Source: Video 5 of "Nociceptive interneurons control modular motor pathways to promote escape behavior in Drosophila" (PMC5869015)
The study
The authors examine nerve-cord interneurons labelled by the driver line 412-Gal4, called Down-and-Back (DnB) neurons, and test their place in the circuits between pain-sensing neurons and movement. They switch neurons on or off and score the behaviour of freely moving third-instar larvae.

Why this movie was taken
It compares larvae whose 412-Gal4 neurons are activated by heat through the warmth-gated channel dTrpA1 (opening card: 412Gal4+, 412-Gal4>UAS-dTrpA) with larvae in which the same neurons are activated while Goro neurons, another group of central neurons, are silenced through 16E11-LexA (silencer probably Kir2.1). 412-Gal4 also labels some cells other than DnB. By the methods, larvae are on 1% agarose with black ink, warmed to about 32.5-33.5 °C, and filmed for 30 s per trial. The view is of whole larvae on a dark background, with no fluorescent activity reporter; the authors use the tracheae to judge body orientation. The conditions probably follow one another after title cards. No clock or scale bar is seen in the frames checked.

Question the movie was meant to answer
What postures and movements do larvae show when 412-Gal4 neurons are activated, and do these differ when Goro neurons are silenced?

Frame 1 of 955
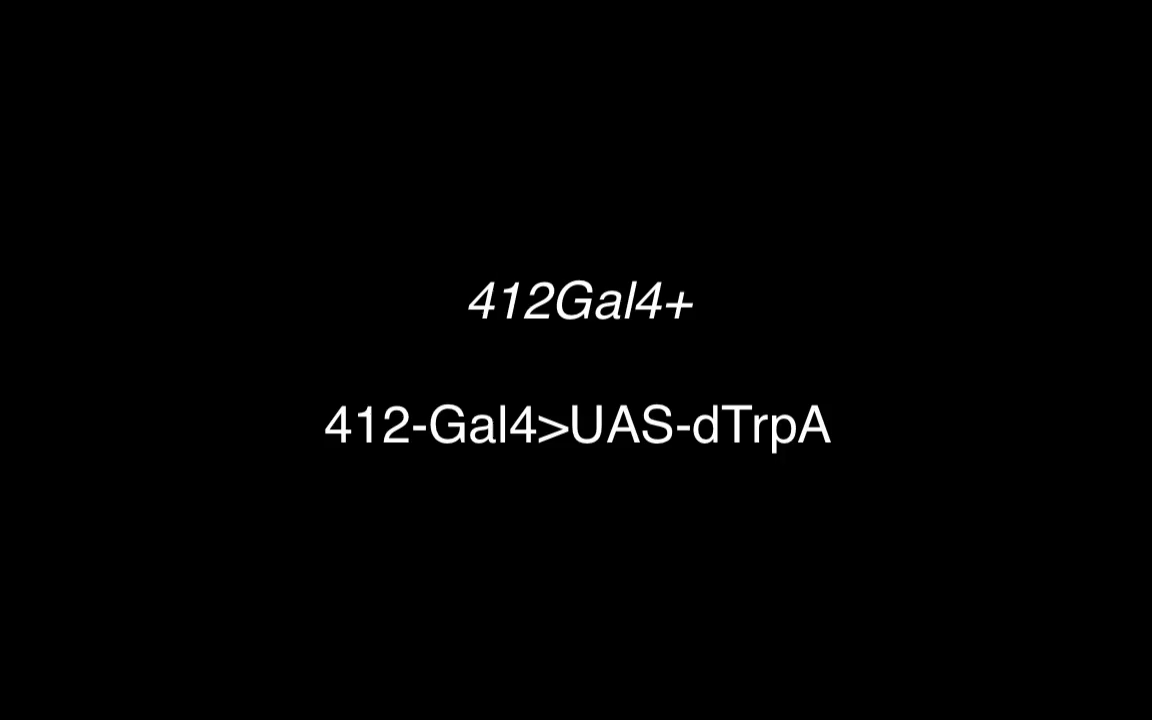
A Drosophila larva escapes noxious heat or a parasitoid wasp's sting by curling its body into a C, rolling sideways about its long axis, and then crawling away quickly. From other work, class IV sensory neurons tiling the body wall detect the threat and pass it to interneurons in the nerve cord, which recruit the motor neurons and segmental muscles that bend and turn the body. DnB neurons sit within this pathway, and Goro neurons are known as command-like cells that promote rolling.

Here the experiment bypasses the sensory step. 412-Gal4 drives dTrpA1, a cation channel that opens with warmth, so at about 33 °C, below the usual threshold for nociceptive rolling, the channel should depolarise the 412-Gal4 neurons directly. Silencing Goro in a second group, probably by Kir2.1 holding those cells hyperpolarised, then asks whether bending and rolling can be separated. Because 412-Gal4 also labels other cells, a posture cannot automatically be credited to DnB alone.

No larva is in view yet. The opening card names only the activation genotype, 412-Gal4>UAS-dTrpA, so the animals that follow should have Goro intact. Their posture, and the turning of their tracheae, will have to stand in for neural activity, which is not reported directly.

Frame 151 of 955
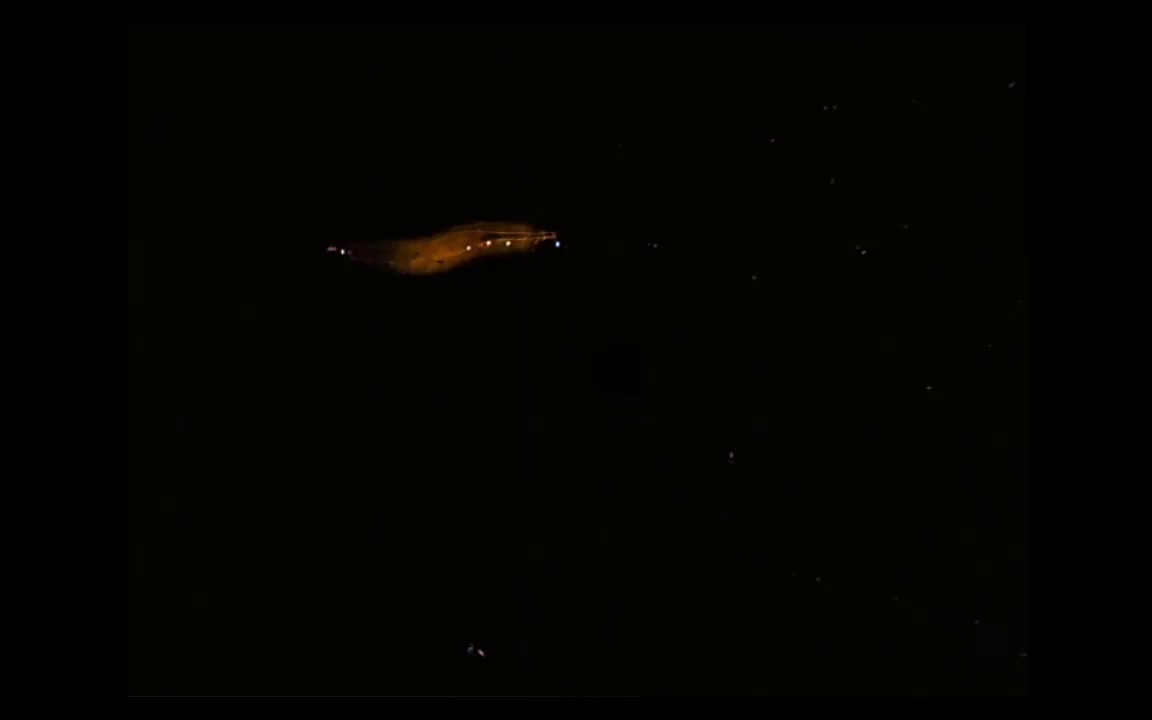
The first larva, presumably the activation genotype with Goro intact, is stretched out in a shallow S, not curled into a C. Segmental muscles on the left and right sides are therefore not locked into a strong one-sided contraction at this moment. The narrow, drawn-out end is probably the head, and the paired dorsal tracheal trunks show as two fine parallel lines toward the other end, where they would open at the posterior spiracles. Both trunks being visible suggests that the back, or a slightly tilted back, faces the camera here.

This posture fits crawling or a pause between bends. Possibly the warmth has not yet depolarised the 412-Gal4 neurons enough to drive bending, or their effect comes in bouts. A single posture after a title card cannot separate these, and neither rolling nor forward progress can be judged yet. What it does provide is a nearly straight reference for this animal, against which bending and tracheal turning can be read.

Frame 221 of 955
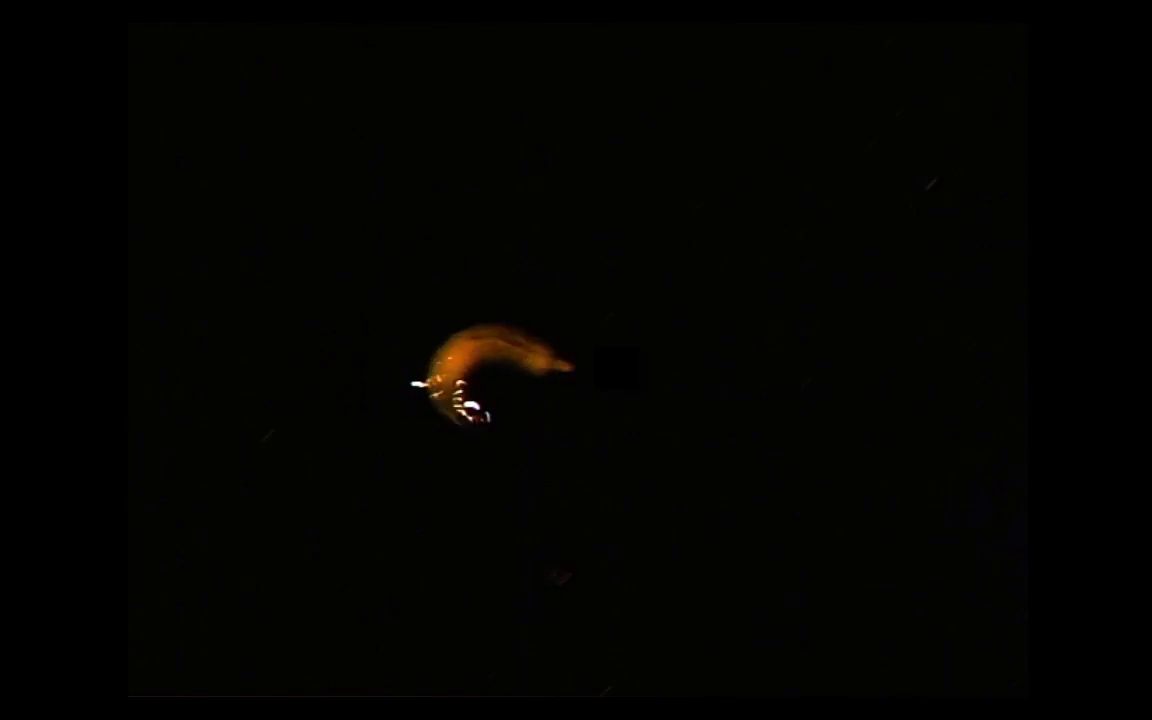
The larva goes into the escape posture and then rolls. Within the first third of this interval it draws both ends toward one side into a tight C. Muscles on the concave side are probably contracting together along many segments, shortening that flank, rather than one segment after another as in crawling. Warmth-gated depolarisation of the 412-Gal4 neurons is the likely drive.

The back then turns into the concavity and the tracheae vanish from view. The posterior spiracles, which mark the dorsal side of the tail, point into the C, pass dark beneath the body, emerge pointing away from the concavity, and come bright over the top again. They go through this cycle twice, and the tracheae reappear along the back half at the end, so the larva makes about two turns about its long axis. Over the same period it travels sideways, concave side leading, by at least half its stretched length against stationary specks, before the view itself moves. In larvae whose muscles have been imaged during rolling, contraction travels around the circumference and peaks in the inner curve of the C (PMC13615696); the same is probably happening here.

The C loosens and tightens during the turns but persists. With Goro presumably intact, bending and rolling occur together, as in natural escape.

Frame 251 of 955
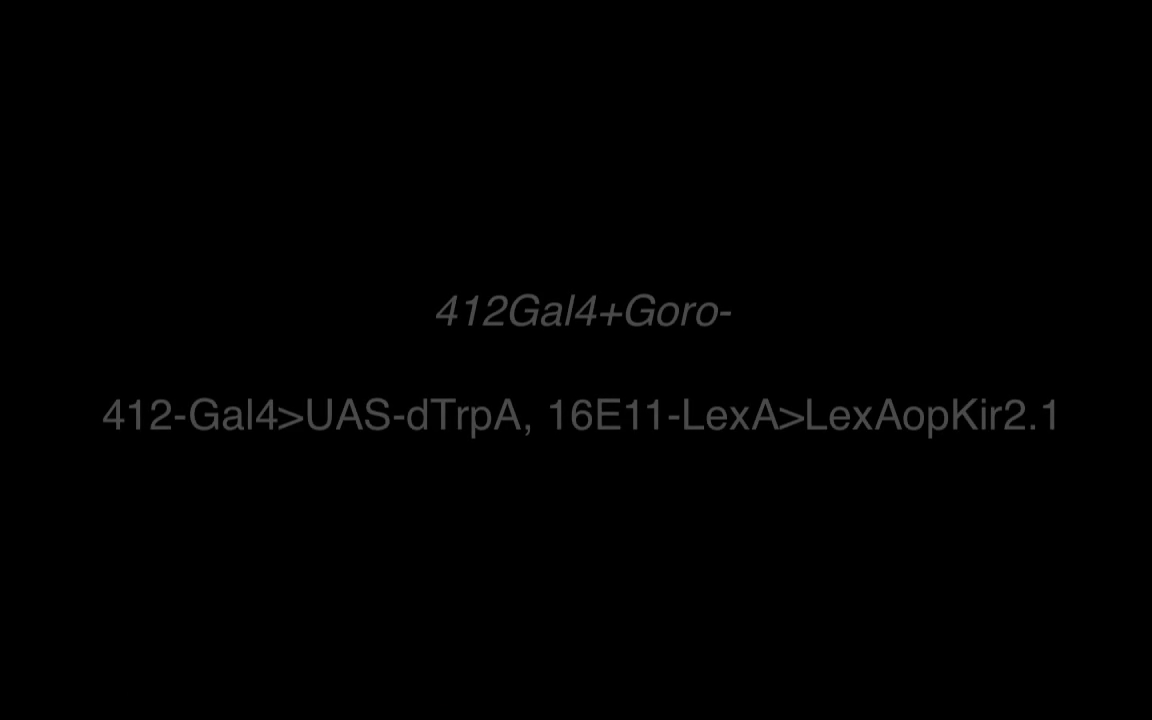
The comparison now moves to larvae in which warmth should still excite the 412-Gal4 neurons but Goro neurons are held quiet. The new card confirms that the silencer is Kir2.1, an inward-rectifier potassium channel that pulls its host cell toward the potassium equilibrium potential, so excitatory input rarely brings it to threshold. LexA and Gal4 act independently, so one animal can carry dTrpA1 in one set of neurons and Kir2.1 in another. The card also supports reading the earlier curled larva as the Goro-intact condition; it was still bent when last seen, so how its bout ended is unknown.

No larva is in view yet. If bending is driven upstream of or in parallel to Goro, these animals should still form a C, but with less sideways travel and tracheal turning. If Goro is needed for both, the C should weaken too. Any Kir2.1 in other 16E11 cells would complicate either reading.

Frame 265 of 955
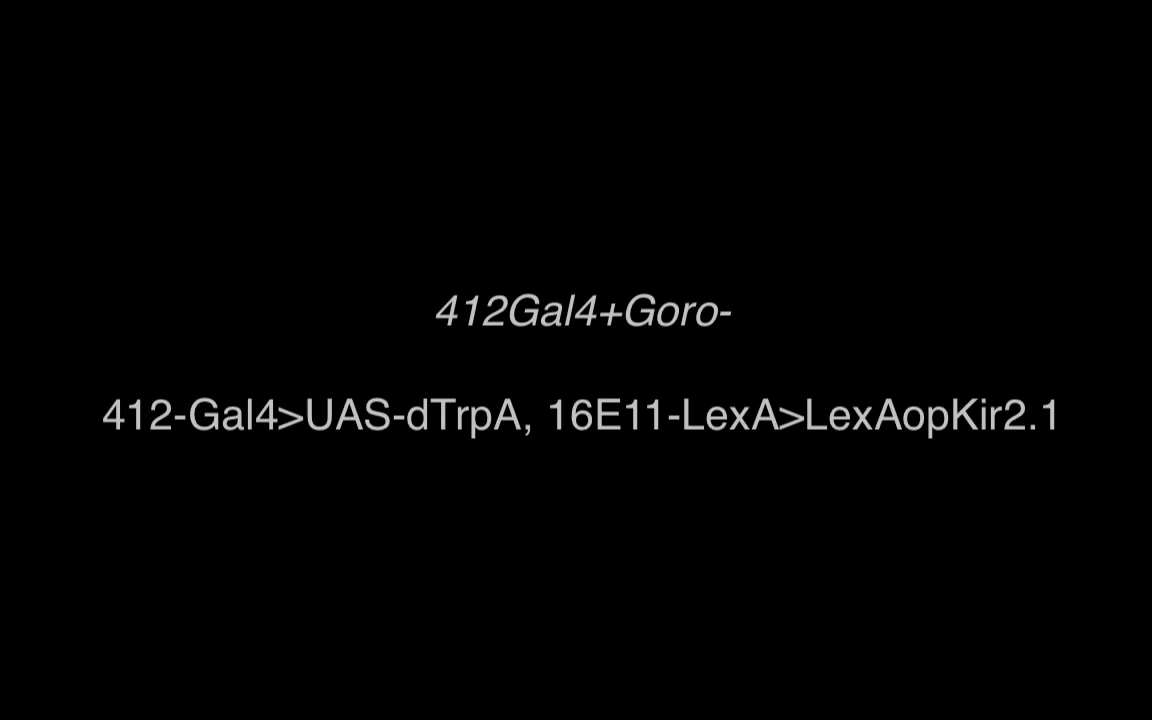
No larva has appeared yet: only the genotype card has become clearer over this interval, so there is still no evidence of how 412-Gal4 activation plays out without Goro.

The card does show that the two manipulations differ in timing. dTrpA1 stays largely closed until the animal is warmed, so 412-Gal4 excitation is acute. Kir2.1 needs no heat, and the card names no switch to delay it, so the Goro neurons have probably been quieted since 16E11-LexA turned on, possibly during development. A missing roll would therefore fit loss of Goro output during the escape, but could also reflect a circuit that matured differently. A preserved C would be easier to interpret, showing that bending can be produced despite Goro silencing, provided the silencing is effective.

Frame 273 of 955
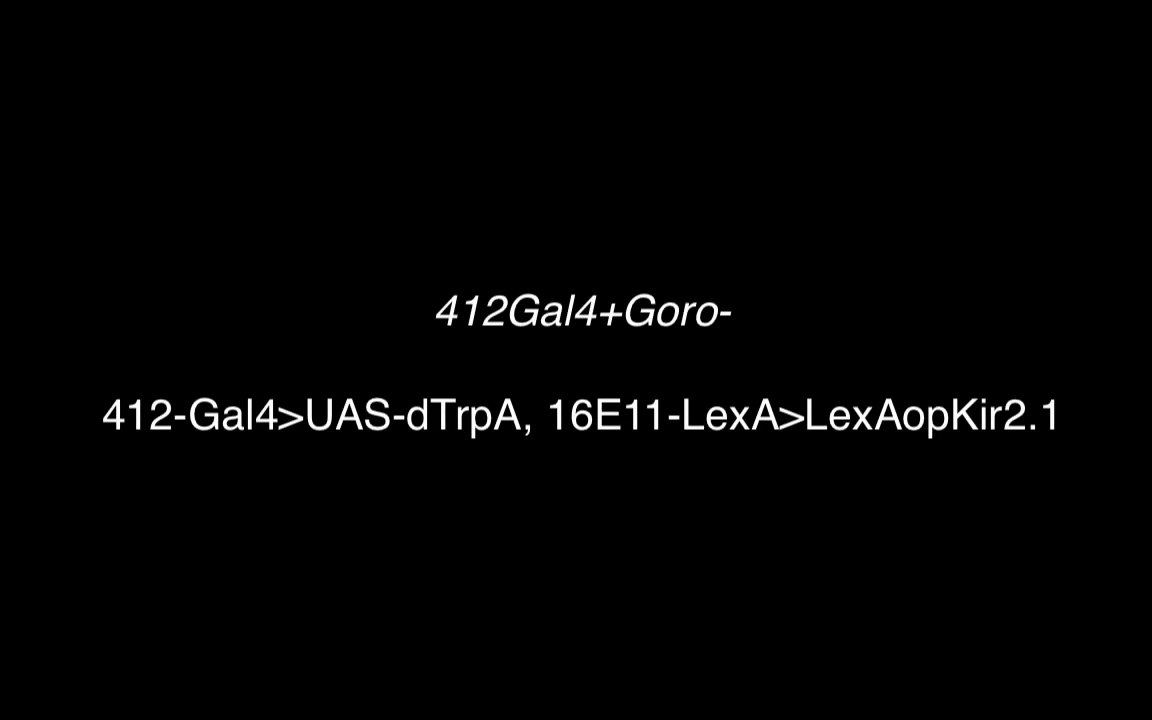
No Goro-silenced larva has been seen yet; only the genotype card is on screen and it is unchanged, so this interval says nothing about whether 412-Gal4 activation can bend or roll a larva without Goro output.

The two movements make different demands on the muscles, which is what the coming animals can test. A C needs only that muscles along one flank stay shortened. To roll while keeping the C, the larva must probably pass that contraction around its circumference, so that different muscles take over the concave side as the body turns. If Goro helps drive that rotation, a larva lacking its output could stay curled with its tracheae at a fixed position around the body. A brief bend alone would be weaker evidence, because larvae also bend when they turn during ordinary crawling.

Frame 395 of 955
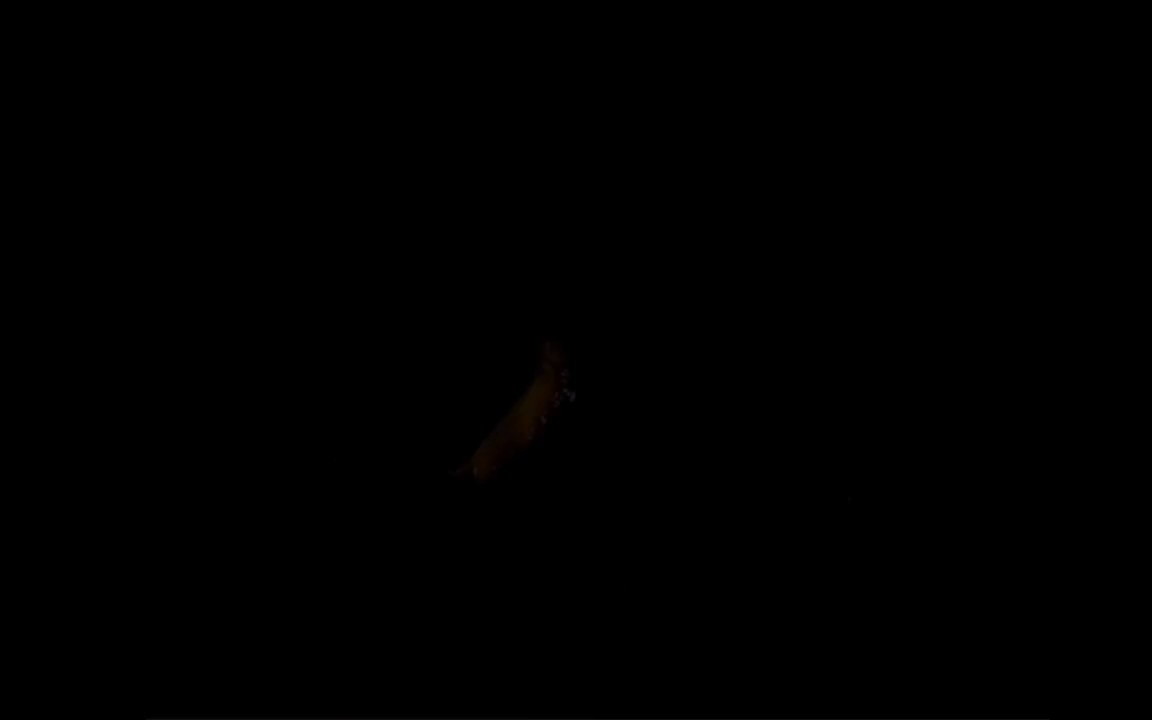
The first larva of the Goro-silenced group, presumably, is now in view, and its body is gently bowed to one side, with most of the bend toward one end. Muscles along the concave flank are therefore probably somewhat shorter than those opposite, but this is far from the tight C of the Goro-intact larva.

A shallow bow could be an early or fading bend driven by the 412-Gal4 neurons, or the ordinary turn of a crawling larva. It does not yet show that bending survives without Goro output, nor that it is weakened, because the first larva was also only mildly curved before it curled. The clip is still very dim, so head, tail and tracheae cannot be assigned, and one posture cannot reveal rolling. What matters next is whether the bend deepens and holds, and whether the tracheae then stay put or turn around the body.

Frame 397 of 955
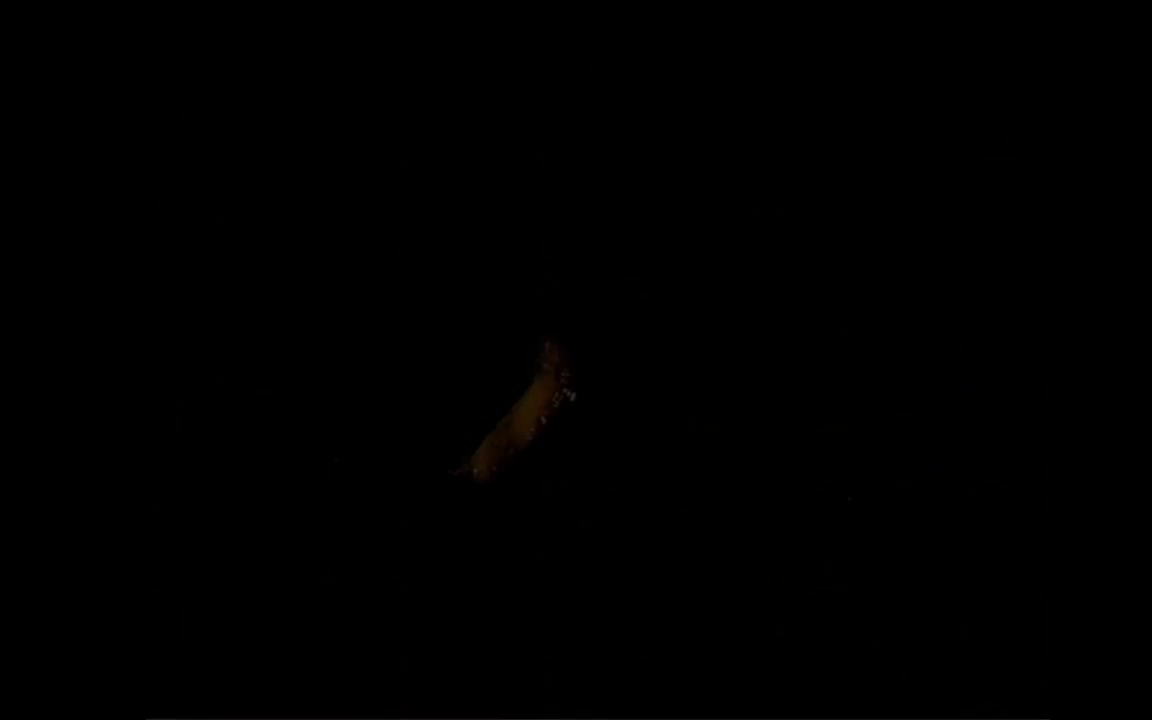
The presumed Goro-silenced larva holds the same gentle bow, with no deepening toward a C, sideways travel or measurable turning. Two frame steps are probably too brief for a wave of segmental contraction to move the body noticeably, so this stillness is not evidence that silencing Goro blocks rolling. The body looks brighter only because the clip is fading in, not because the muscles or neurons have changed state.

The clearer view allows a tentative body axis. A small projection at the blunter end may be the posterior spiracles, where the tracheal trunks open, which would make the narrower, more bent end the head. If so, the curvature lies mainly in the anterior segments, as when a crawling larva turns its head, though an early bend driven by the 412-Gal4 neurons could look the same. The tracheal trunks still cannot be traced, so the side facing the camera remains unknown.

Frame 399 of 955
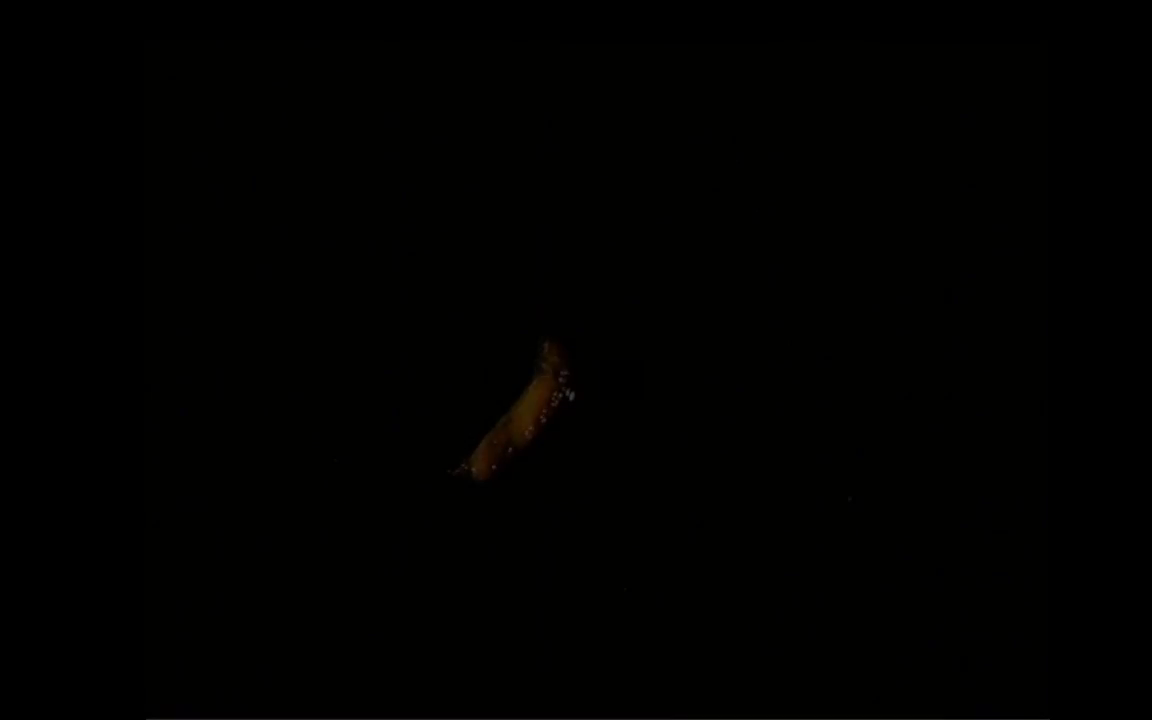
The presumed Goro-silenced larva keeps its shallow bow, with neither end drawn inward and no sideways travel over these two frame steps. The difference in muscle length between its two flanks is therefore essentially unchanged. That fits a held weak bend or a pause in crawling, and it is too short a sample to tell whether the 412-Gal4 neurons are driving the posture or whether loss of Goro output limits it.

The projection at the blunter end keeps its place at the body tip. The small glints along it probably come from its wet surface, so it still fits the posterior spiracles, with the narrower, bent end as the head. The paler stretch in mid-body is probably fat body or gut showing through the cuticle. It keeps its place within the outline, so there is no sign of turning, but the tracheal trunks still cannot be traced to check this.

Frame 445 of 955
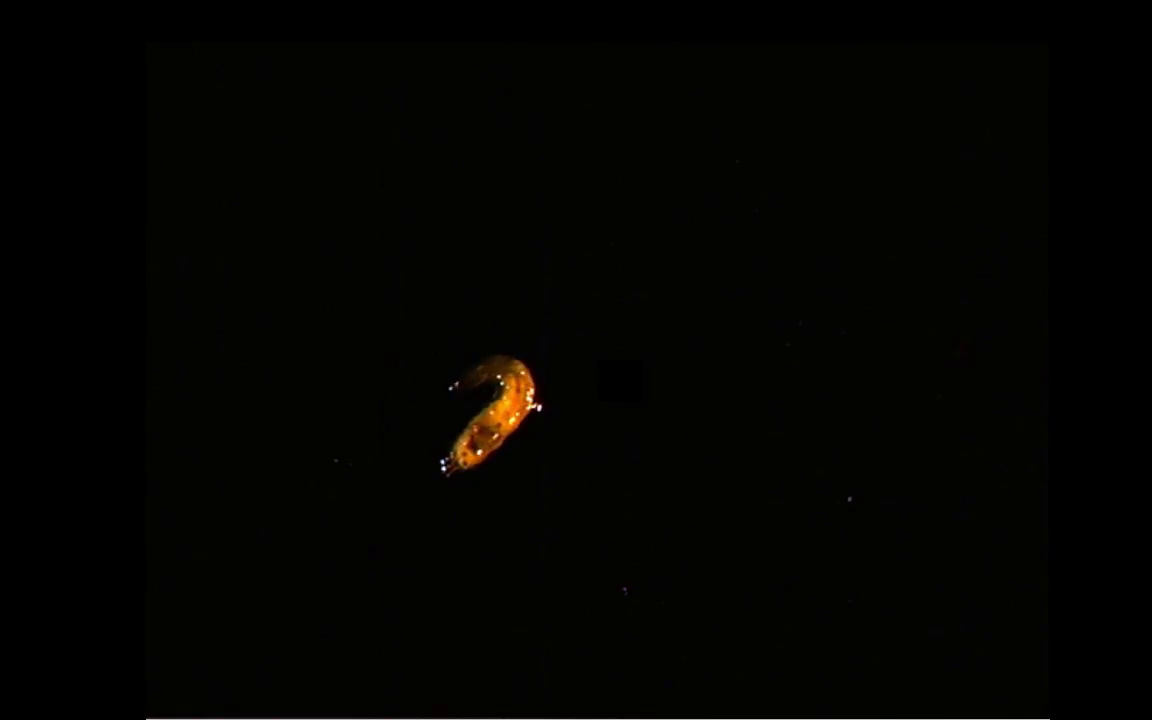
The presumed Goro-silenced larva now bends strongly, carrying its narrower end around to one side until the shallow bow becomes a hook. Muscles along the concave flank are probably shortening together across the front and middle segments, while the rear half stays nearly straight. The paired projections at the blunt end are now clear and fit the posterior spiracles, which confirms the narrower end as the head.

As the bend begins, the body also makes a small, quick turn about its long axis. In the first half of the interval the pale internal stretch slides toward the concave flank, a dark patch comes into view in the middle of the rear, and the two spiracles separate side by side. The turn is only a fraction of a full roll and then stops: the patch and spiracles hold their places while the front goes on curling. The tail stays almost in place against the specks, so there is no clear sideways travel.

The 412-Gal4 neurons may therefore drive strong bending without normal Goro output, with rotation started but not carried through. A deep exploratory turn remains possible. Whether the bend holds is the next test.

